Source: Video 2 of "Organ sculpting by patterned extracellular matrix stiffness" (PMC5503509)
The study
The authors examine the mechanics of the Drosophila egg chamber (follicle), in which a follicle-cell epithelium encloses germline cells and is itself encased in a basement membrane (BM). They ask what role the cells and the BM play in organ shape, using atomic force microscopy, genetic manipulation and osmotic swelling.

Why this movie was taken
It is part of the osmotic swelling assay. Live dissected follicles are stuck to a glass-bottomed dish and the medium is replaced with deionized water, so that water enters and challenges the BM. The follicle here is mutant for fat2, which encodes an atypical cadherin; such mutants are known for defective egg elongation. White/grey is FM4-64, used to visualize the follicle; green is Collagen IV-GFP, marking the BM. Single panel, with parts of neighbouring follicles at the left. Printed clock 00:00 to 02:00, most likely min:s (the methods give images every 15 or 30 s); about 5 distinct frames. Stage and scale are not stated.

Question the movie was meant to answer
How do the follicle's size and shape, its cells and its BM respond to water, and if the BM fails, when and where?

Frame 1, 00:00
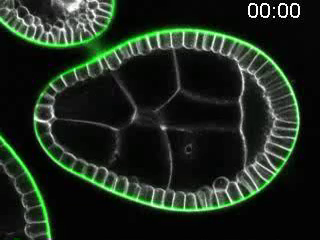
The egg chamber is a pressurizable package: large germline cells enclosed by a single layer of follicle cells, which rest on a thin outer shell of BM. Nurse cells fill the anterior and middle, while the small oocyte lies behind them, with taller follicle cells around it than over most of the nurse cells. The follicle cells face the germline apically and the BM basally. Known from other work, Fat2 at their basal surface supports collective migration around the long axis, which helps build a circumferentially polarized, anisotropic BM; without it, follicles stay rounder.

Deionized water should enter the cells osmotically and expand them, loading the BM from within. Where the follicle stretches, and where its shell gives way, will then report how resistance is distributed when Fat2 is missing.

At the clock's start the follicle is intact. Collagen IV-GFP forms an unbroken, smooth line around it, and FM4-64 outlines a continuous epithelium and distinct nurse cell and oocyte borders. The mutant is still egg-shaped, roughly one and a half times as long as wide, with a narrower anterior. One rounded cell profile protrudes apically toward the germline near the oocyte; whether that reflects early swelling or existed beforehand cannot be told from one frame.

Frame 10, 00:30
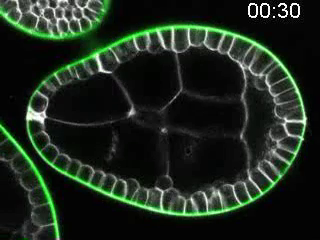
The follicle is taking up water and loading its BM, which stretches without failing. Over 30 s the egg chamber grows about 5% in both length and width, so its proportions hardly change. If the unseen third dimension grew similarly, volume rose about 15%. This near-even expansion gives no sign yet that the mutant shell yields preferentially along one axis. The Collagen IV-GFP line remains continuous and smooth.

The follicle cells swell faster than their shell: about a tenth fewer cell profiles now line the BM although its outline has lengthened by only 5%, so each takes a wider share. Their apical faces dome further toward the germline while their basal faces stay flush with the BM, probably because the BM restrains the basal side and the apical side is softer. Rounded profiles now lie apically beside the oocyte and a nurse cell, probably bulging or displaced cells. The single profile seen near the oocyte at the start is no longer in view, so the optical plane has shifted too. The anterior nurse cell border bows and meets a different junction, which that shift could explain as well as unequal pressure. The FM4-64-bright wedge at the anterior tip may be polar cells, squeezed or newly in plane.

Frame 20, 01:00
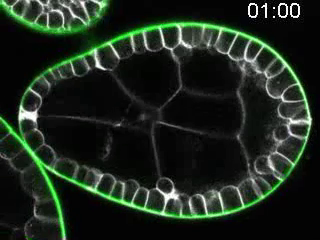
The follicle is still filling with water against an unbroken shell. Length rises about another 4 to 5% and width about 3%, so expansion remains close to even and the aspect ratio only edges toward 1.5. Any bias toward length is too small to separate from a shifting plane or from contact with the neighbouring follicle, whose BM now touches the anterior flank. The Collagen IV-GFP line stays continuous and smooth, so the BM is stretching without failing.

The epithelium is running out of basal room. Since the start about a quarter of the follicle cell profiles have left the BM line, while the line itself has lengthened by only about 9%, so the remaining cells sit on bases nearly half as wide again. They also dome further apically with their bases flush with the BM. Rounded profiles beside the oocyte and nurse cell persist, and another now appears near the oocyte, which fits swelling neighbours squeezing some cells toward the germline. The anterior nurse cell border is straight again, through a change of plane or of pressure between nurse cells. The FM4-64-bright anterior wedge persists, fitting a stable group such as polar cells.

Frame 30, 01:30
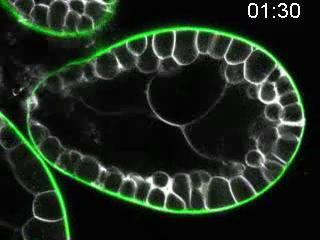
The follicle has most likely burst near its anterior end, so the BM shell is recoiling instead of stretching. After a minute of growth, length falls about 4% and width about 5%, yet the follicle stays larger than at the start, so the recoil is only partial. FM4-64-labelled material fills part of the previously empty space outside the anterior tip and flank. On that flank the Collagen IV-GFP line drops to about half its earlier brightness and is slightly kinked, but no clear hole is resolved, so the tear may lie out of plane. Elsewhere the line keeps its brightness, smoothness and continuity, which points to local failure. The follicle cells beneath the dim stretch lose their FM4-64 outlines too, through cell loss or local tilt out of focus.

The germline probably flows toward the leak. The anterior nurse cell borders largely disappear, probably through rupture or displacement, and the remaining borders bow into rounded arcs that seem to lie further anterior. Follicle cells keep widening, and more rounded profiles crowd apically, especially posteriorly, as the epithelium loses its single-layered order. Near the oocyte, FM4-64-bright material fills a gap between one cell's rounded base and the BM, so basal attachment is probably giving way there. The anterior FM4-64-bright wedge is now disrupted.

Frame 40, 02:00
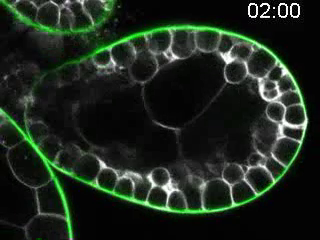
The follicle is no longer inflating or recoiling appreciably. Its length recovers by only 1 to 2% and its width by less than 1%, so the size drop at 01:30 came quickly and then levelled off, as expected if the leak had relieved most of the pressure. The FM4-64-labelled debris outside the anterior end increases little, though it reaches further along the flank past the neighbouring follicle. Most of the escape therefore probably happened in the previous interval. Collagen IV-GFP fades again by about half along the anterior tip and flank, which strengthens the case for local BM failure. No torn edge is resolved, and the follicle cells beneath fade as well, so tilt out of focus could contribute. The BM elsewhere remains continuous and as bright as before.

The germline still rearranges: the lower nurse cell–oocyte border, if it is the same one, swings anteriorly and straightens, consistent with continued flow toward the leak.

Follicle cells keep rounding and widening on the BM. FM4-64-bright material persists between them without clearly increasing, probably in loosened membrane folds. The detached cell base near the oocyte stays curved away from the BM. A neighbouring rounded profile now appears subdivided, through internal vesicles or overlapping cells. The epithelium thus deteriorates within a largely intact shell.

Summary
The egg chamber acts as a pressure vessel: germline and follicle cells take up water, and the Collagen IV-containing BM bears the load. From 00:00 to 01:00 the follicle grew about 10% in length and 8% in width, nearly evenly, while the BM line stayed smooth and continuous. Follicle cells swelled more than the shell could accommodate. About a quarter fewer cell profiles lined the BM by 01:00, the remaining ones broadened and domed into the germline, and rounded profiles appeared apically.

Between 01:00 and 01:30 the follicle probably burst near its anterior end. It shrank 4 to 5% on both axes without returning to its starting size, FM4-64-labelled material appeared outside, Collagen IV-GFP halved on the anterior flank, and many nurse cell borders disappeared. By 02:00 size had levelled off, as expected once pressure is relieved. Little further material had appeared outside, but the anterior BM was fainter again, while the rest stayed continuous. The epithelium kept losing its single-layered order inside a mostly intact shell.

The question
The movie answers it partly. Swelling and proportions are clear at 00:00, 00:30 and 01:00: the aspect ratio rose only from about 1.46 to 1.49, so this fat2 follicle enlarged without much shape change. Failure is timed to the 30 s before 01:30, and the evidence at 01:30 and 02:00 places it anteriorly. No torn edge is resolved, so the exact site is inferred, and some material could come from the neighbouring follicle.

The study's wild-type follicle (Video 1) gives a contrast: it had lengthened only about 4% by 01:00, stretched to roughly 15% over the following minutes, and shed material at its posterior pole only at about 13 min. That agrees with faster failure without Fat2. Stage and the delay after adding water may differ, however, and some young wild-type follicles in the study's survey of genotypes also burst within minutes. In other work the wild-type BM is softest at the poles and stiffest centrally, and fat2-depleted follicles have disrupted stiffness and aspect ratios near 1.55 instead of 1.96 at stage 8 (PMC6659696). One mutant follicle cannot show how losing Fat2 alters the burst site.

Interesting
1. Follicle cell profiles on the BM fell by about a quarter in the first minute while the outline lengthened only about 9%, and rounded profiles accumulated apically. Swelling cells may compete for limited basal area and squeeze neighbours out. I am fairly sure of the crowding but less of its cause, since the plane shifts. Early loss of integrin makes pre-follicle cells detach and become internalised (PMC6918751), so tracking labelled cells in three dimensions with integrin levels altered would test it.

2. FM4-64-bright, narrow cells sit at both poles from 00:30, and the anterior group is disrupted when leakage appears. If these are polar cells, they may resist swelling or mark a mechanical discontinuity where the shell fails; the wild-type follicle also leaked at a pole. This is a guess. A polar cell marker, faster volumetric imaging and burst mapping across many follicles would test it.

3. Many nurse cell borders disappear around the burst, while others survive as smooth arcs. Sudden flow may tear or displace them, or swelling may rupture them first. I am unsure which. A germline membrane marker with a cytoplasmic dye in one nurse cell, imaged every second, would show the order.

